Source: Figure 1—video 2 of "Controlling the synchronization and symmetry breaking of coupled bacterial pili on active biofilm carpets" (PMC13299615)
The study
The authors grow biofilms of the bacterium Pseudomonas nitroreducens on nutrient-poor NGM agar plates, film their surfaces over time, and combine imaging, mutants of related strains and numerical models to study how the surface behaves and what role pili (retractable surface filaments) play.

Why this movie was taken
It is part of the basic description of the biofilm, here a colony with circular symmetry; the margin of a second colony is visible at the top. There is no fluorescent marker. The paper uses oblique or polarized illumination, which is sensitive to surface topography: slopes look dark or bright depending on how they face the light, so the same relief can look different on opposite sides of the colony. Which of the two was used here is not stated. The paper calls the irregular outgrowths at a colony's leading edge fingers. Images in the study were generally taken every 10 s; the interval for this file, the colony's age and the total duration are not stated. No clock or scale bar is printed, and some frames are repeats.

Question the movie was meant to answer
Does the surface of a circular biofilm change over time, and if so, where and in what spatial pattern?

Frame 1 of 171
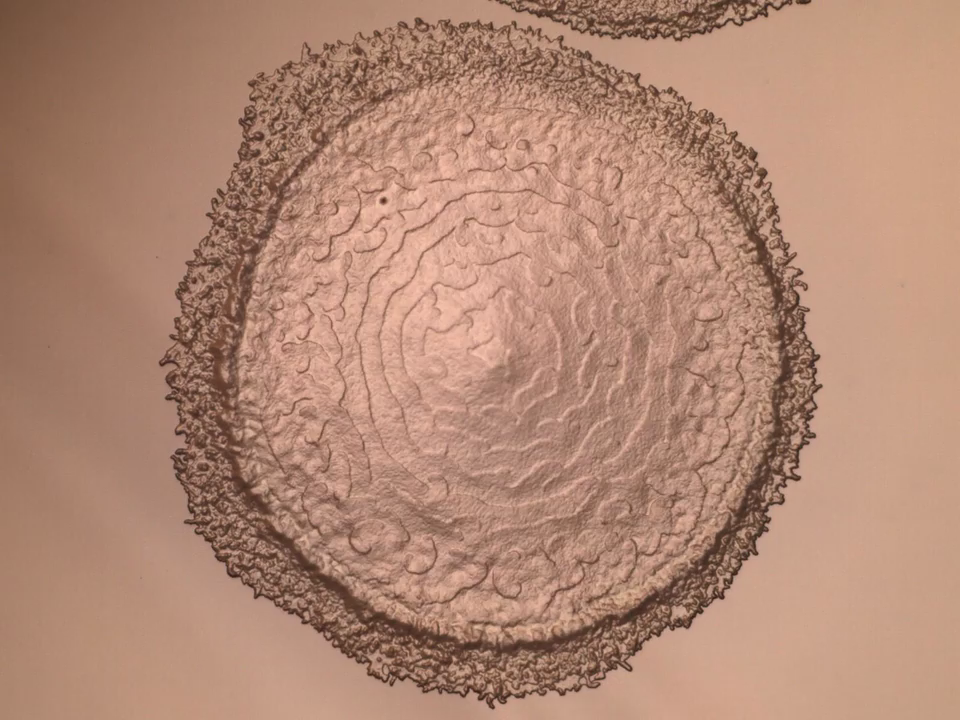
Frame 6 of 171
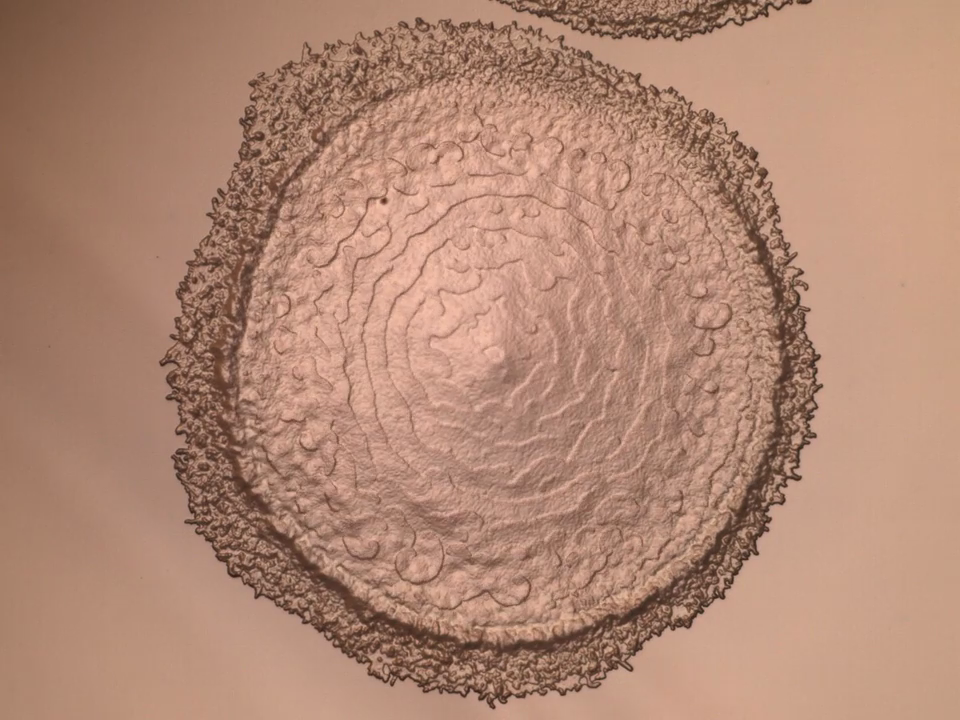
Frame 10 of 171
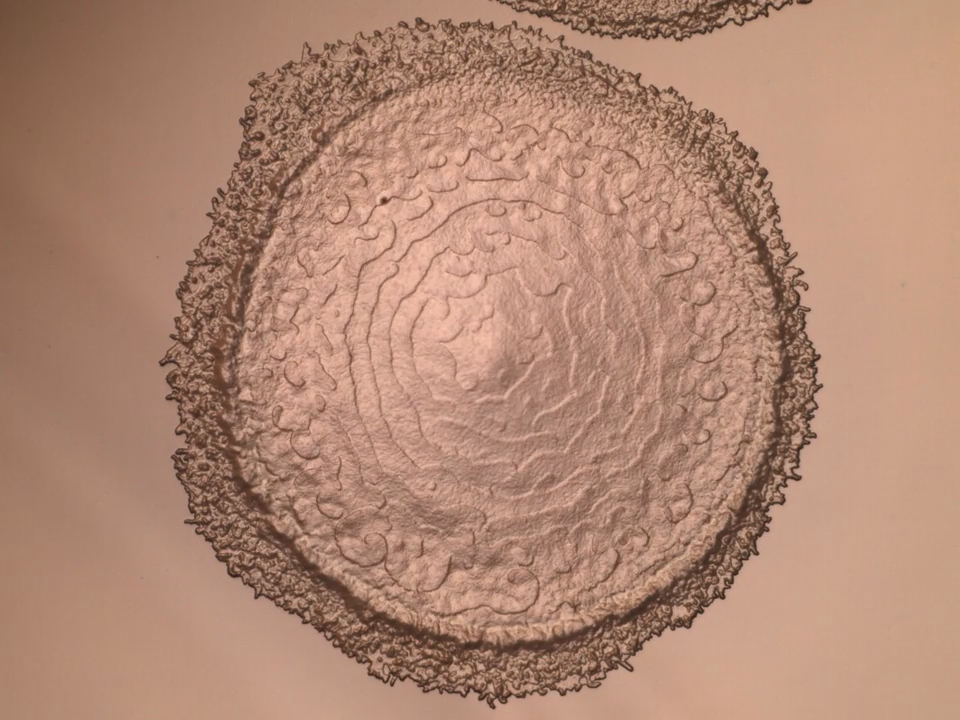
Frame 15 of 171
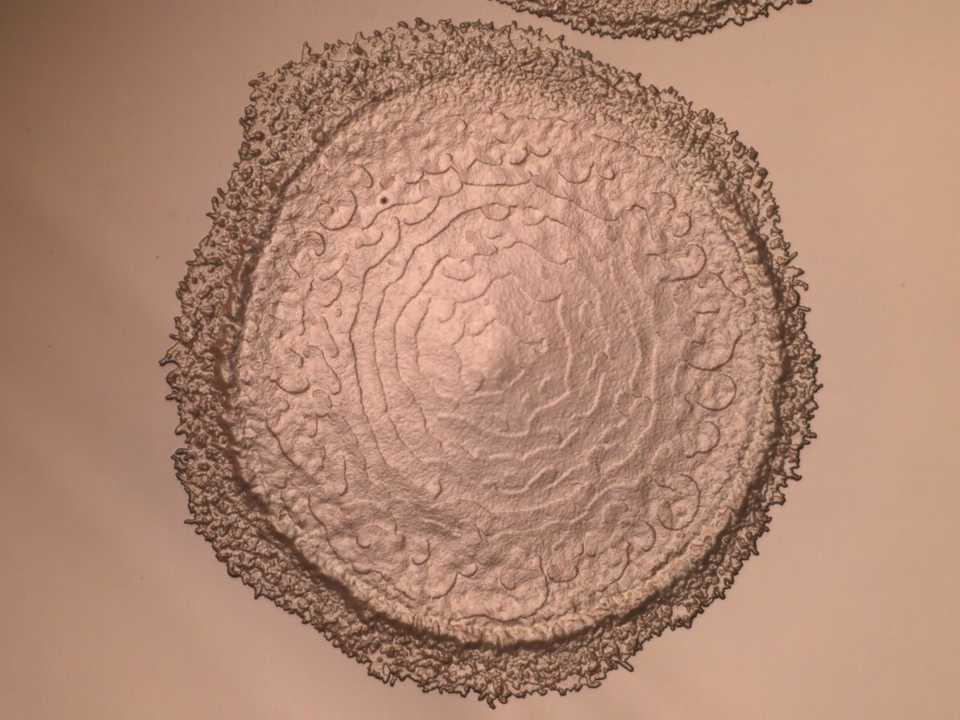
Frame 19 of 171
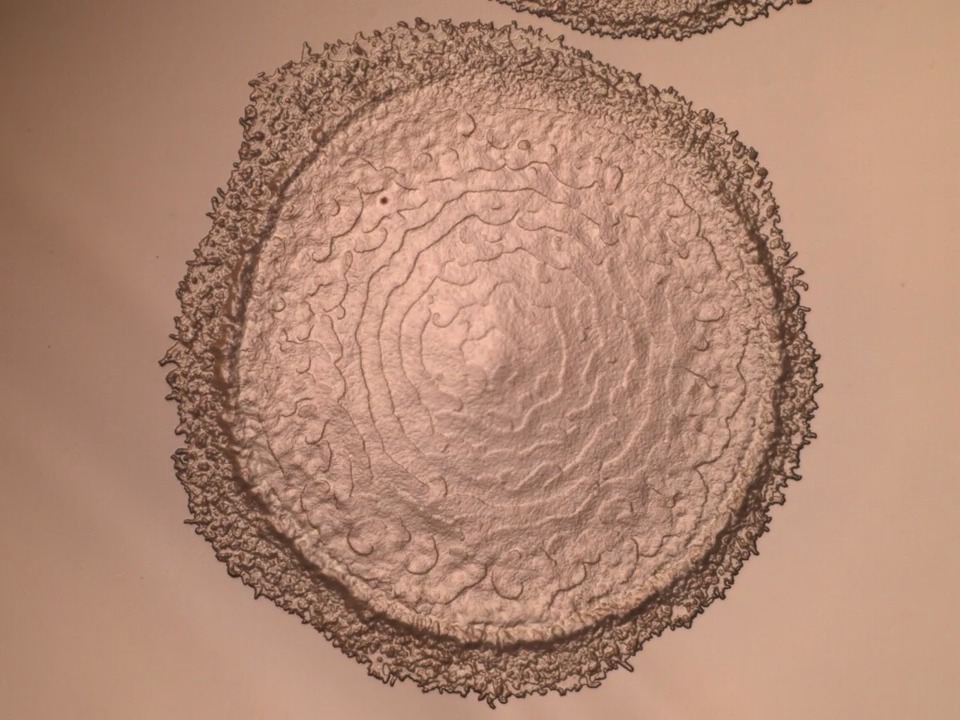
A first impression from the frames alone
Self-sustained travelling deformation waves: pinned spirals and rings in an outer belt, long fronts converging inward from it. Seen: hooks widen into loops, join into scalloped fronts that leave toward the shoulder, and reappear at almost the same sites about every 18 frames for nine or so cycles. The kymograph shows a repeated C shape, one arm running out and one running in from a fixed radius, while the apron below stays as flat stripes. A passively buckled biofilm would keep static wrinkles. Inference: cells act as coupled oscillators or an excitable sheet, and the mechanical output repeats in minutes if images are 10 s apart. Nothing in the background predicts waves or spirals. Pilus retraction is a plausible motor but is not seen.

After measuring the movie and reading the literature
Ripples on a bacterial colony pack ever tighter
The surface of one round bacterial colony ripples rhythmically, with small repeating sources near the rim sending waves both outward and inward, and the inward ripples crowd together and slow down during the film; the paper reports the rim spirals, the inward waves and the slower centre but does not mention the crowding.

What could not be tested comes first: no film of a pilus mutant of this species, no tracked beads and no longer recording were available. The motor and the eventual fate of the waves are therefore inferred or open.

The reader was right about what moves. Inside the colony's shoulder the surface oscillates throughout while the fingered apron does not, and drift and repeated frames do not explain it. In an outer belt, hooks curl into loops, and phase defects return to the same places with the same sign: 64% lie within 9 px after 84 unique frames, against 17% by chance. Fronts run outward beyond about 213 px from the centre and inward inside it.

One correction: there is no single period. It rises from 11.8 unique frames in the belt to 16.1 at the centre (a second method gives a smaller central value).

Most of this is in the source paper. It reports rim spirals and inward waves, shows this colony in Figure 1b, and plots period against radius beside it, in the image served as Figure 5, apparently swapped with Figure 4. It attributes the inward direction to the frequency gradient. The pilus motor rests on PA14 mutants.

What I did not find in the paper is that the inward waves crowd. Between r 50 and 200 px the number of waves rises in 12 of 12 sectors, on average from 5.44 to 6.82 in 90 unique frames. Direct counts rise, inward fronts slow by 18-24%, and outward belt fronts do not slow. Uniform synthetic waves give zero gain. The mean gain matches the frequency mismatch (1.38 against 1.40), but that is largely bookkeeping: mismatched rhythms must either wind up or lose fronts, and the net loss is small. Figure 1 video 1 crowds in 6 of 6 bands; Figure 6 video 1 is too short to tell.

Several measurements cut the other way. Sectors follow prediction only loosely (r = 0.43), the frequency mismatch shrinks about 10% between halves, and the lower-right count flattens at the end. Smoothed interior defects increase, and the overall wave number dips at the last point. In video 1 the gain exceeds its estimate, 5.1 against 4.0. In the paper's own gradient simulation the waves also crowd, but the slow side speeds up, so crowding may be a step toward locking.

My reading, held at about 55%, is that the interior is being wound up by unlocked local rhythms rather than driven beat for beat by the rim. Longer filming would decide: do the fronts keep crowding, lock, or break? A cut between belt and centre would test whether the inner rhythm is local.

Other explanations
1) Crowding as a transient toward entrainment by the faster rim. For: the simulation does this, and the frequency mismatch falls about 10% here. Against: the centre-to-belt period difference is still large and the centre does not speed up. Likelihood 30%; one short film cannot decide. 
2) Completed one-to-one entrainment. Against: periods differ by about 35% between belt and centre by spectrum. Likelihood 5%. 
3) Fronts lost at dislocations, holding the spacing constant. For: interior defects exist and smoothed counts rise. Against: spacing shrinks in 12 of 12 sectors. Likelihood under 10% as the main account. 
4) Drying or ageing slows everything. For: all radii lengthen their period slightly. Against: outward belt fronts do not slow. Likelihood 15% as a contributor. 
5) Refocus, illumination or playback artefact. Against: static apron and agar, small drift, regular repeats removed. Under 3%. A moving liquid film is not excluded by this movie alone. 
6) Static wrinkles: excluded by periodic travelling fronts. 
The likelihoods are not exclusive, since contributors overlap.

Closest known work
PMC13299615 (source, opened and read): same colony, rim spirals, inward waves, period-radius plot and frequency-gradient cause. Left as new: the measured crowding and slowing of inward fronts without locking, the outward arm and the recurring core sites. 
PMC11643631 (opened as a short extract only): kinematic waves and cell-autonomous slowing in the vertebrate segmentation clock; same general idea, different system and no surface motion. 
PMC4199486 (not opened, abstract): frequency gradient proposed to make waves in Tribolium. 
Liu et al. 2024 on P. aeruginosa spiral waves is cited by the source; searches did not return it and I did not read it, so overlap there is unchecked.

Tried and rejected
A single colony-wide period of 18 file frames: rejected, it holds only for the belt. Drift, repeats, illumination and apron motion: rejected. Winding as an analysis artefact: a uniform-frequency synthetic control gives 0 and direct peak counts rise. Singularity counts as spiral counts: dropped as too noisy; smoothed and unsmoothed counts disagree on a trend. Crowding in Figure 6 video 1: not testable, too few cycles. First scripts failed on a missing module and on memory.

